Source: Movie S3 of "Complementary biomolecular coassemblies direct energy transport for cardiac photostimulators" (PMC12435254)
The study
The authors make films from two peptides carrying light-absorbing units, an electron donor (DGREFEF-4T) and an electron acceptor (KFKF-PDI), assembled together. They culture neonatal rat ventricular myocytes (NRVMs) or human stem cell-derived cardiomyocytes on them and test how the material and pulsed light affect the cells.

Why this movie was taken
It is a recording before light stimulation. NRVMs sit on the coassembled KFKF-PDI/DGREFEF-4T film on a conductive PEDOT:PSS layer. Movie S4 has the same caption but during 415 nm light pulsed at 2 Hz; S1 and S2 are another such pair, and S5 and S6 use plain glass. It is not stated whether S3 and S4 show the same field. Single panel, apparently transmitted light; no fluorescent marker is mentioned, and the blue-green tint is not explained. Scale bar 100 µm. No clock is printed; frame interval and real duration are not given. Many frames are repeats (about 491 distinct of 4412).

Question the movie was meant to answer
What contractile activity, if any, does the cell layer show before the light is applied, and where, how often and how regularly?

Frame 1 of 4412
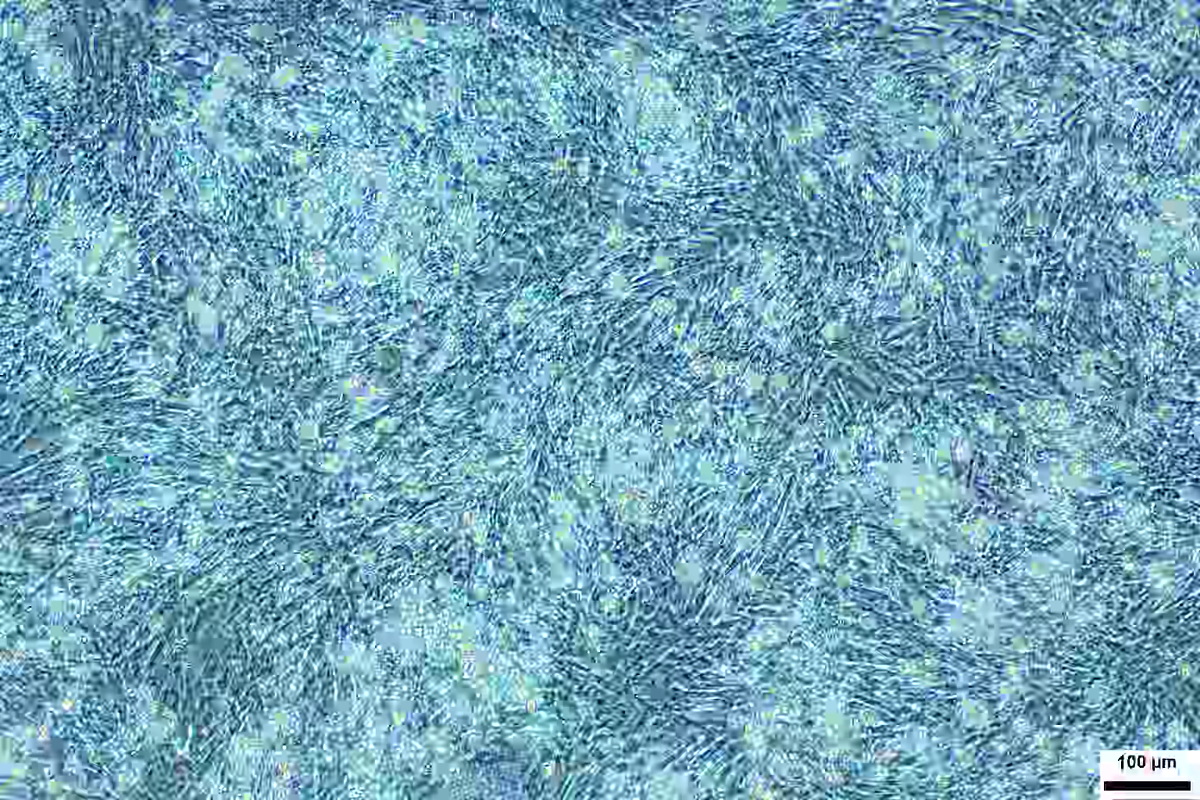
Neonatal rat ventricular myocytes appear here as a dense, near-continuous sheet on the donor/acceptor peptide film, with spindle-shaped profiles a few tens of micrometres long packed side by side. Neighbouring profiles share an orientation over roughly 100 µm or more, and these domains curve into one another, as expected when crowded, elongated cells align on a surface without imposed grooves. Paler patches between them may be cell clusters, rounded cells or uneven film. Without a marker, I cannot separate myocytes from the fibroblasts that commonly accompany them, and the film may add to the texture.

In such cultures generally, some myocytes depolarise spontaneously. Calcium enters through L-type channels, triggers further release from the sarcoplasmic reticulum and activates the sarcomeres; reuptake and extrusion of calcium then relax the cell. Gap junctions pass the depolarisation on, so a well-coupled sheet beats as a unit, while poorly coupled patches twitch independently or stay quiet.

This recording provides the baseline before 2 Hz light, against which any pacing by the film must be judged. The layer looks largely covered and intact, but one frame cannot show whether it beats. The test is whether cells shorten and return together, locally, or not at all.

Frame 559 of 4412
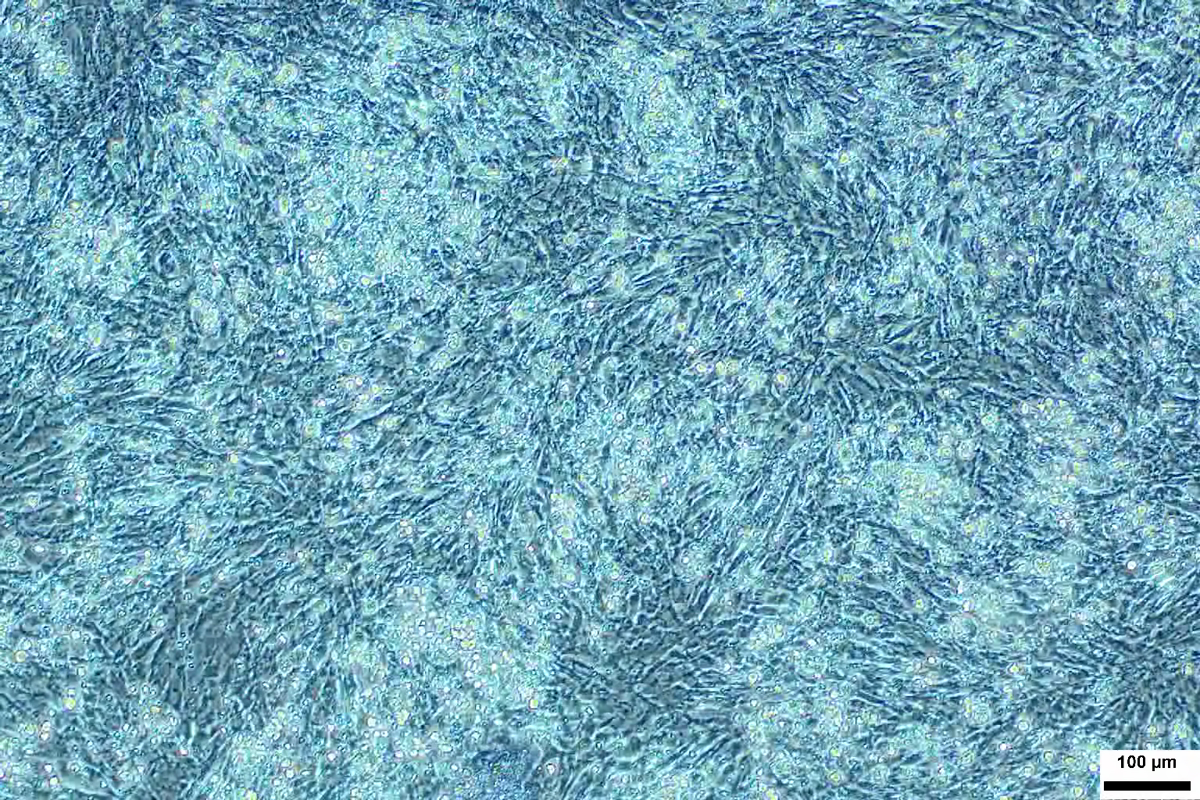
The myocyte sheet contracts once, early in this interval, and then rests. Around frame 81 almost every region shifts by about a micrometre, and the most mobile by nearly 4 µm, neighbouring regions pulling in different directions; within a distinct image or two they have all but returned. A brief, reversible pull in many directions at once fits myocytes shortening together, and not stage movement, which would carry everything the same way. A slow common drift of about 4 µm does the latter, without changing the cells' spacing.

The clearer view also refines my first note. Many pale patches contain crowded, bright, rounded bodies roughly 10 µm across, so they look more like rounded cells on or within the layer than bare film. They are probably poorly spread, loosely attached or dying cells, though no viability marker confirms this.

The wide extent of the beat suggests that excitation spreads through a coupled layer. The long rest that follows, more than 450 frames, shows that the spontaneous activity is not a steady rhythm at this stage. One beat cannot yet say what starts it.

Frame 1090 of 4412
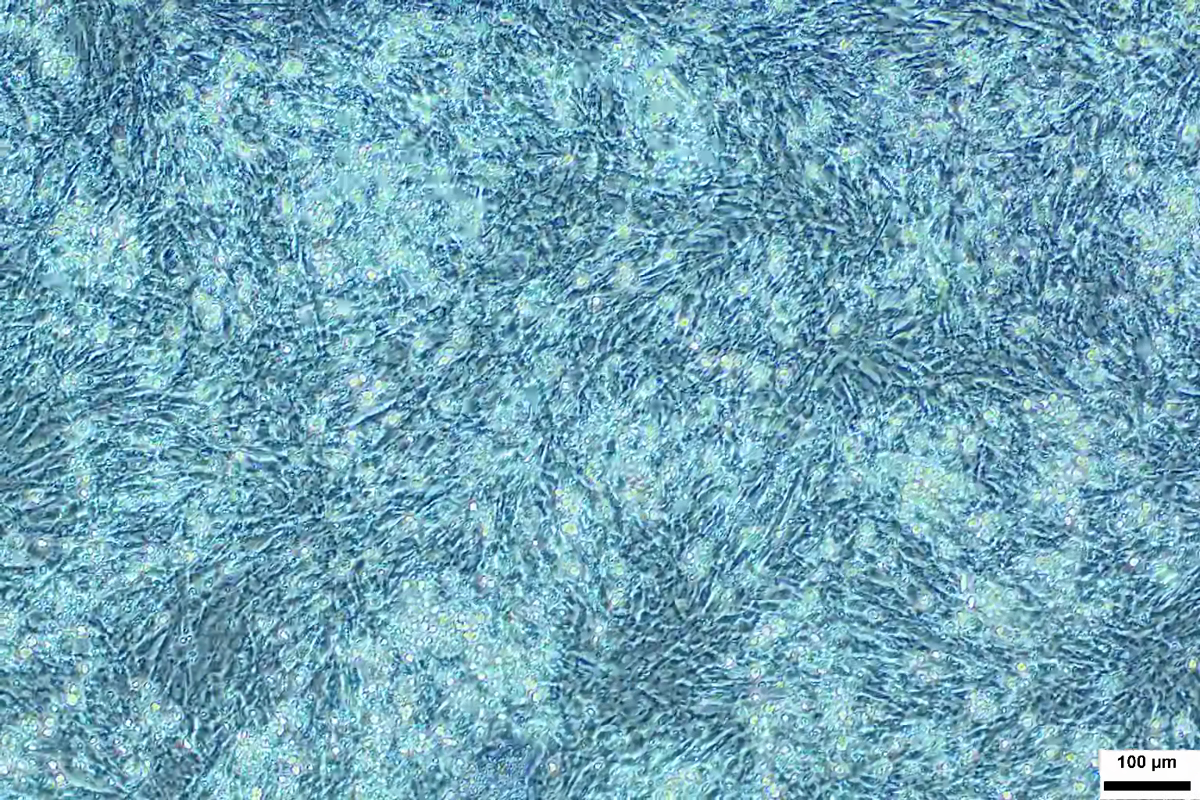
The myocyte sheet is now beating in bouts. After its long rest it contracts strongly around frames 601 and 641, with weaker movements up to about frame 697, then lies still for roughly 370 frames before a second bout starts near frame 1065. Another contraction near frame 1089 falls at the end of this interval, so the softened detail here accompanies real shortening: most regions are displaced by more than half a micrometre, a few by about 5 µm.

Each region moves in nearly the same direction in every strong beat. That is expected if the same myocytes shorten against the same attachments and neighbours, the stronger regions stretching the weaker ones each time. The cells return between beats, which argues against contracture, in which persistently high calcium or depleted ATP would keep cross-bridges engaged.

The weaker movements may be feebler beats, or full beats caught while rising or falling, because the distinct images are sparse. The grouping suggests that the drive switches on and off: probably an intermittent pacemaking group, or excitation that starts, circulates and stops. A common drift of about 6 µm underlies the motion but does not create it.

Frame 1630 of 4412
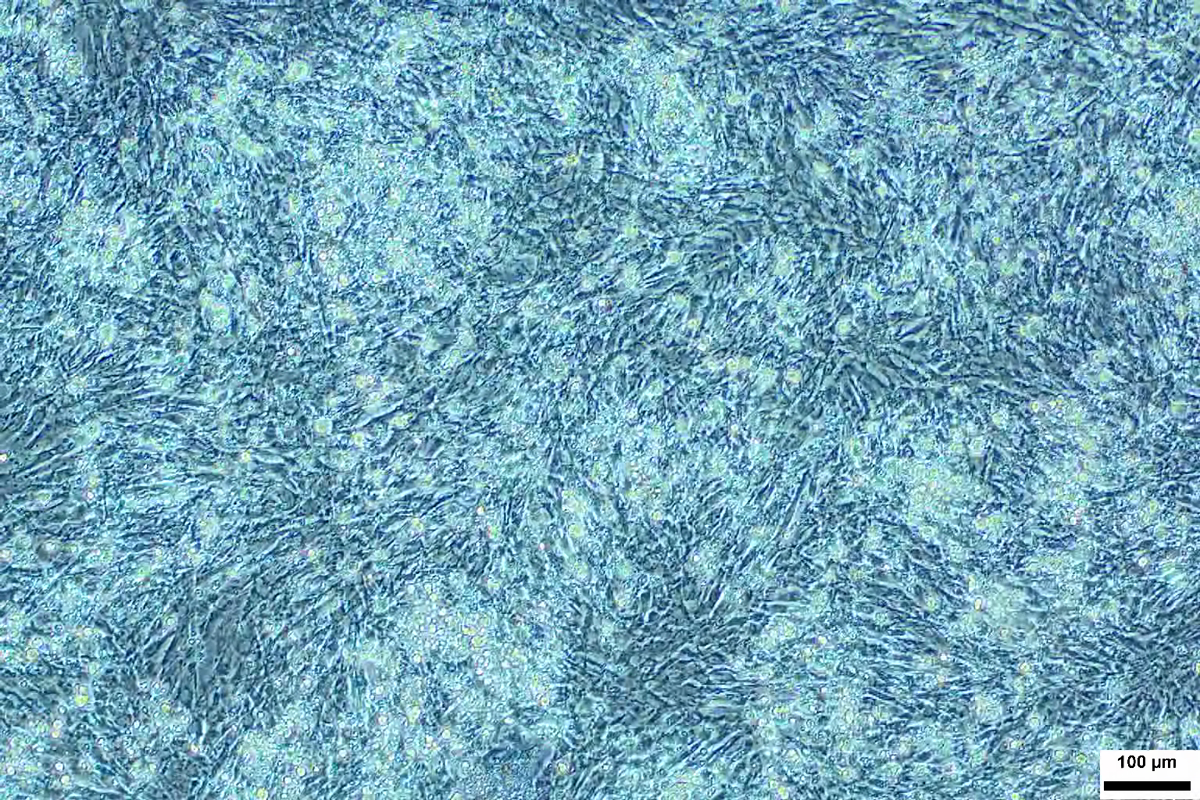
The myocyte sheet completes its bout and returns to rest. Strong contractions recur at roughly 16- to 70-frame spacing, with weaker movements between some of them, until about frame 1273; the layer then stays still through frame 1630. The beats again move nearly all regions together and in their usual directions, so the layer behaves as one coupled, if intermittent, tissue.

Relaxation has two parts. After each beat most of the displacement disappears by the next distinct image, but about a tenth to a fifth remains between beats, and after the last beat this remnant fades over about 100 frames. Calcium reuptake and extrusion would explain the fast part. The slow part could be diastolic calcium that stays raised during frequent beating and is then cleared, or a viscoelastic layer and film easing back; movement alone cannot separate these.

In other neonatal rat monolayers, pauses also occur between bursts of faster beats, more often on some substrates than others (PMC4452796). The pause here could likewise reflect excitation that stops spreading or a pacemaking group that tires, for instance when sodium loading during rapid firing drives the sodium pump and hyperpolarises the cells.

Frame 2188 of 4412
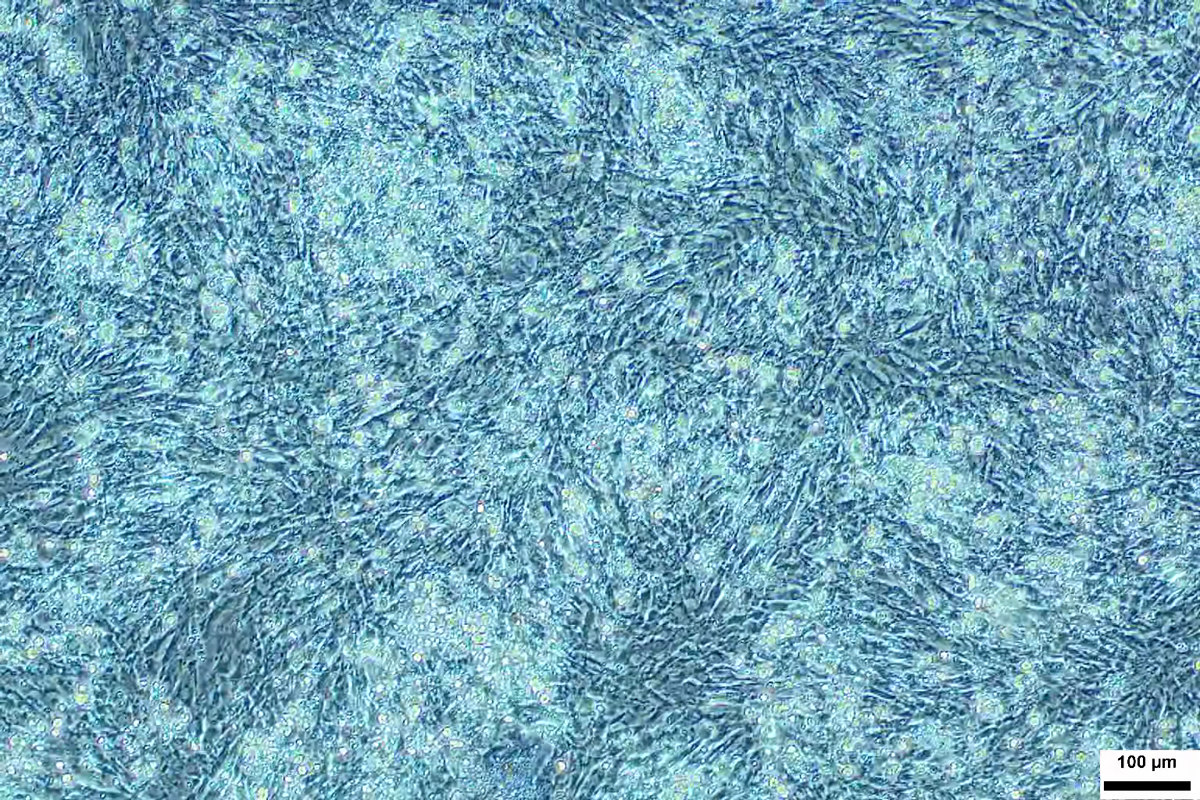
The myocyte sheet runs through two bouts in quick succession. The first starts near frame 1665, has a strong beat near 1681, then only weak movements of about a quarter of full size until strong beats return between about 1801 and 1857. After a rest of only about 100 frames the second bout is the most vigorous so far: from about frame 1993 to 2105 strong shortening appears in nearly every second distinct image. By frame 2188 the cells lie at rest again.

The weak phase of the first bout still moves regions in much the same pattern as a full beat. This could mean that fewer myocytes are recruited or each shortens less, for example because calcium stores or excitability have not recovered; sparse images could also miss the peaks. The regular run in the second bout would suit one dominant source, either a pacemaking group or a circulating wave, holding control of the sheet.

I cannot read the true beat rate from this run. A twitch usually occupies a single distinct image, so faster beats could fall between images and appear slower than they are. Neither the source nor the direction of spread can be resolved.

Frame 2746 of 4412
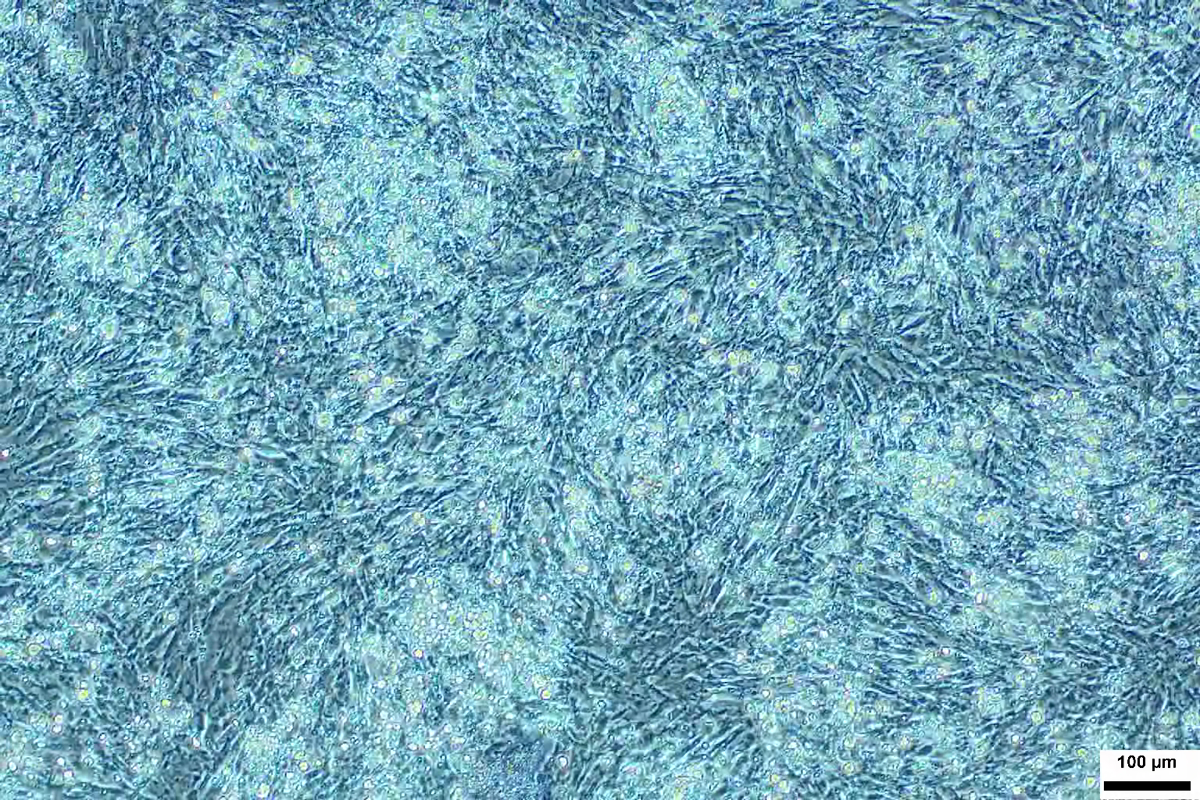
The myocyte sheet beats again in one bout, from about frame 2409 to 2537, with rest on either side. At least six strong contractions appear; between them a small part of the displacement persists, and it fades after the last one as before. The first strong beat engages almost all the mobile regions in the same distinct image. Excitation crosses comparable rat monolayers fast enough, even during slow re-entry (0.15–0.66 s per cm in PMC4452796), to cover a field this size in tens of milliseconds, so I cannot tell where this bout begins.

One further point matters for the later light test. The cells are already imaged with transmitted light on a film built to absorb light. Bouts start and stop without an obvious change in this illumination, so a simple steady drive by the lamp would not explain their timing. A contribution from constant light cannot be excluded, because its spectrum and intensity are not given. The spontaneous bouts mean that beating seen under 415 nm pulses cannot by itself be credited to the pulses; it would have to differ from this pattern or follow the pulse timing.

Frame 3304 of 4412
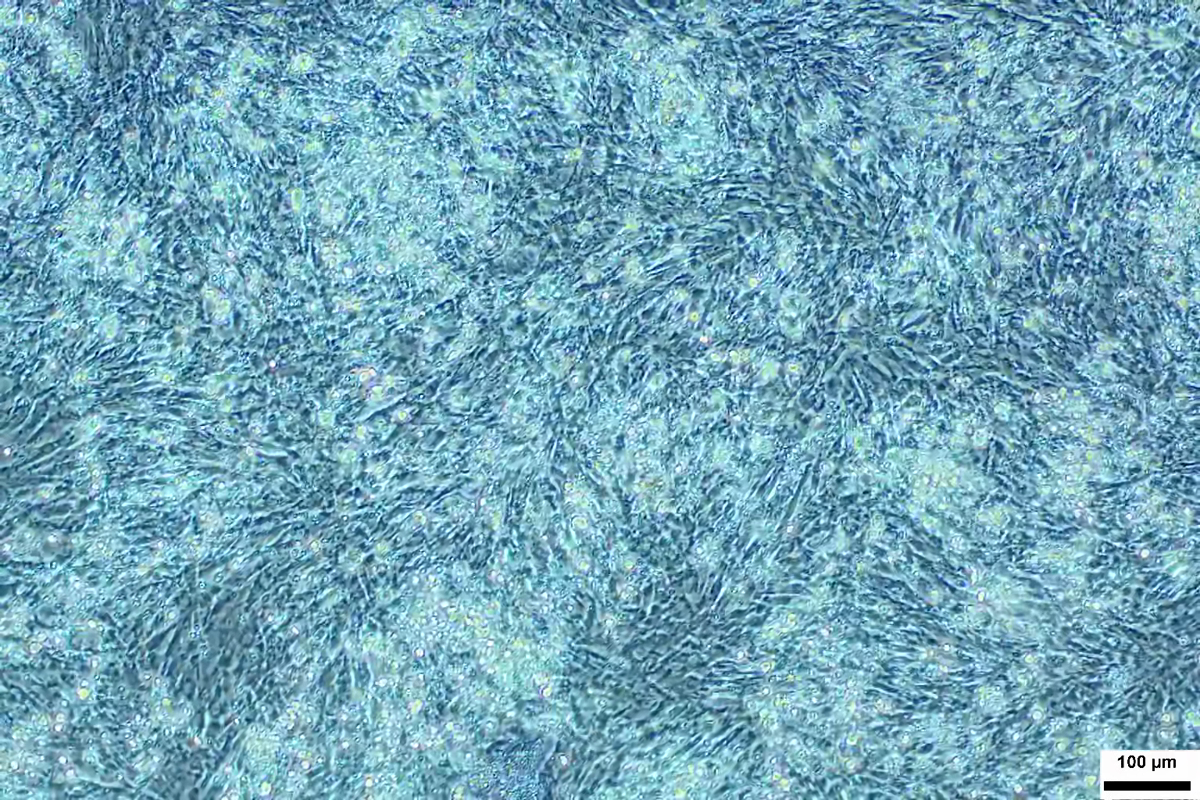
The myocyte sheet has one complete bout in this interval and is well into another. The first runs from about frame 2849 to 2993: strong beats up to about 2929, then movements of only a fifth to a quarter of that size before it stops. After a rest of about 180 frames a new bout begins near 3177, and frame 3304 falls between its beats, with the cells almost back at their resting positions.

The fading end of the first bout is informative. Weak terminal movements keep roughly the pattern of the strong beats, so they look more like the same sheet shortening less than like a different group of cells taking over. Smaller calcium transients after a run of beats, or excitation failing to reach all the cells, could cause it; the sparse images may also exaggerate the decline by missing peaks.

Detail softens during the bouts and recovers in the pauses. The rapid displacement and changing cell thickness probably make the picture hard to encode, so the softening accompanies beating even though much of the lost texture is compression. Rounded cells whose outlines fade then should not be taken as shed.

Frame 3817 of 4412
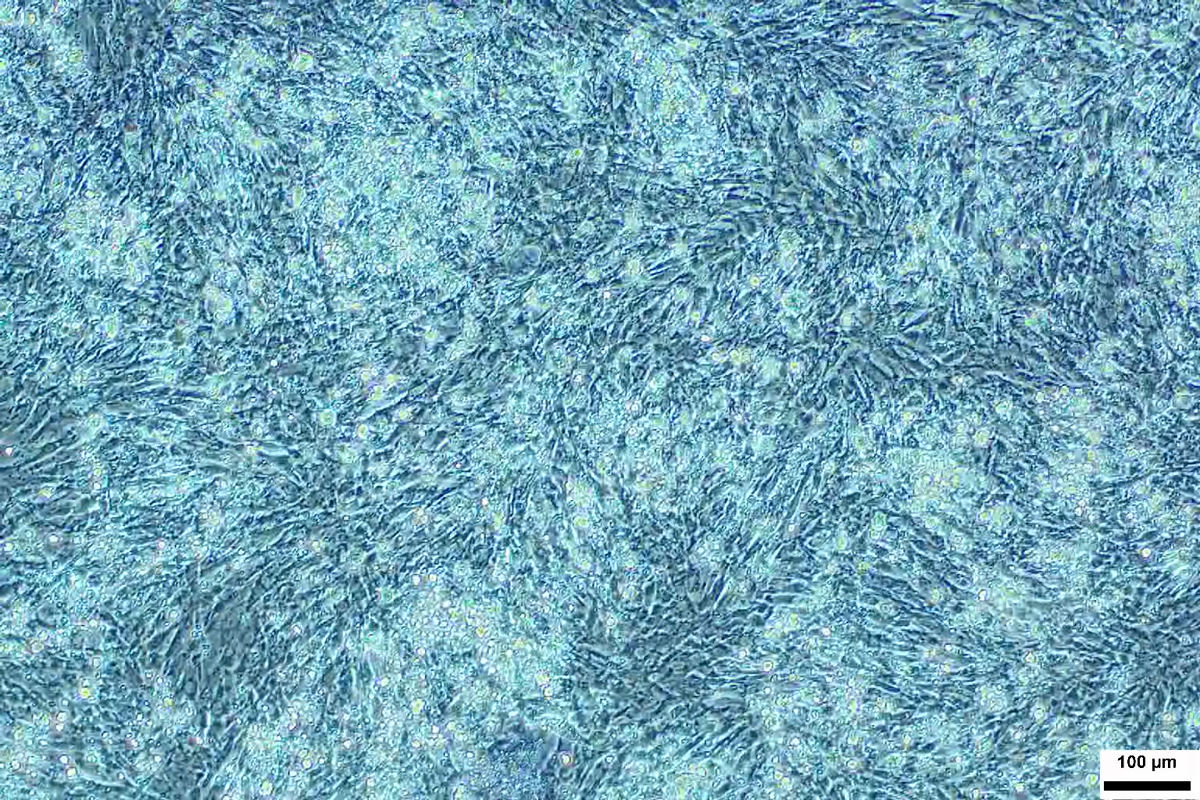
The myocyte sheet finishes its bout, rests, beats through another, and is at rest again by frame 3817. Strong beats near frames 3329 and 3345 end the first bout; the next runs from about 3513 to 3625 with at least four strong contractions, and the cells then stay in place for nearly 200 frames. Rests of about 170 to 200 frames now separate the bouts, shorter than the 370 to 520 frames early in the recording, so spontaneous activity is becoming more frequent. Gradual warming, recovery after handling or a drift in pacemaking drive could do this, but none is measured.

Cell composition may shape how the sheet moves. In other neonatal heart cultures, fibroblasts proliferate while most myocytes soon stop dividing; fibroblasts can load myocytes electrically where they couple and resist their shortening. Here the mobility is uneven: some regions move by several micrometres and others hardly at all, although they move together. Still regions may be rich in fibroblasts, more firmly attached or simply balanced between opposing pulls. The spindle-shaped cells could be either type, so this remains a guess.

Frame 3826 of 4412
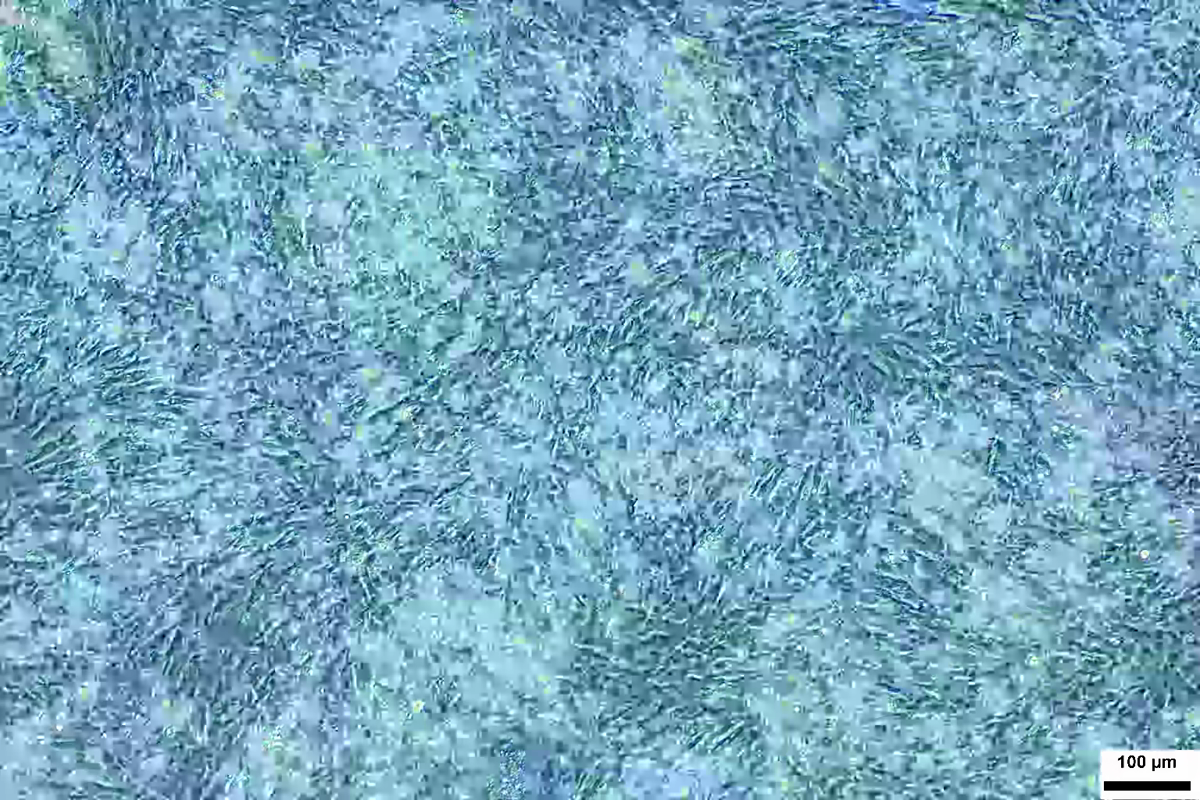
The myocyte sheet contracts, starting a new bout after nearly 200 frames of rest. Within a few frames most regions are displaced by more than half a micrometre, and the most mobile by about 5 µm, in the same directions as in earlier beats. Neighbouring regions pull different ways while the sheet as a whole hardly shifts, so this is shortening within the layer and not movement of the stage.

The beat arrives across all the mobile regions within one distinct image, as expected when gap junctions spread excitation quickly; the point of origin cannot be resolved. Synchrony this wide suggests good coupling even though the activity as a whole is intermittent.

Fine detail is lost and tone shifts in straight-edged patches at the same time, more severely than in other beats. Cells cannot produce such edges, so the video encoding is probably being refreshed or overwhelmed as the layer moves. Many rounded cells become unreadable for that reason, which is not evidence of detachment or death. The loss of texture is an encoding effect; the repeatable displacement underneath it is the beat.

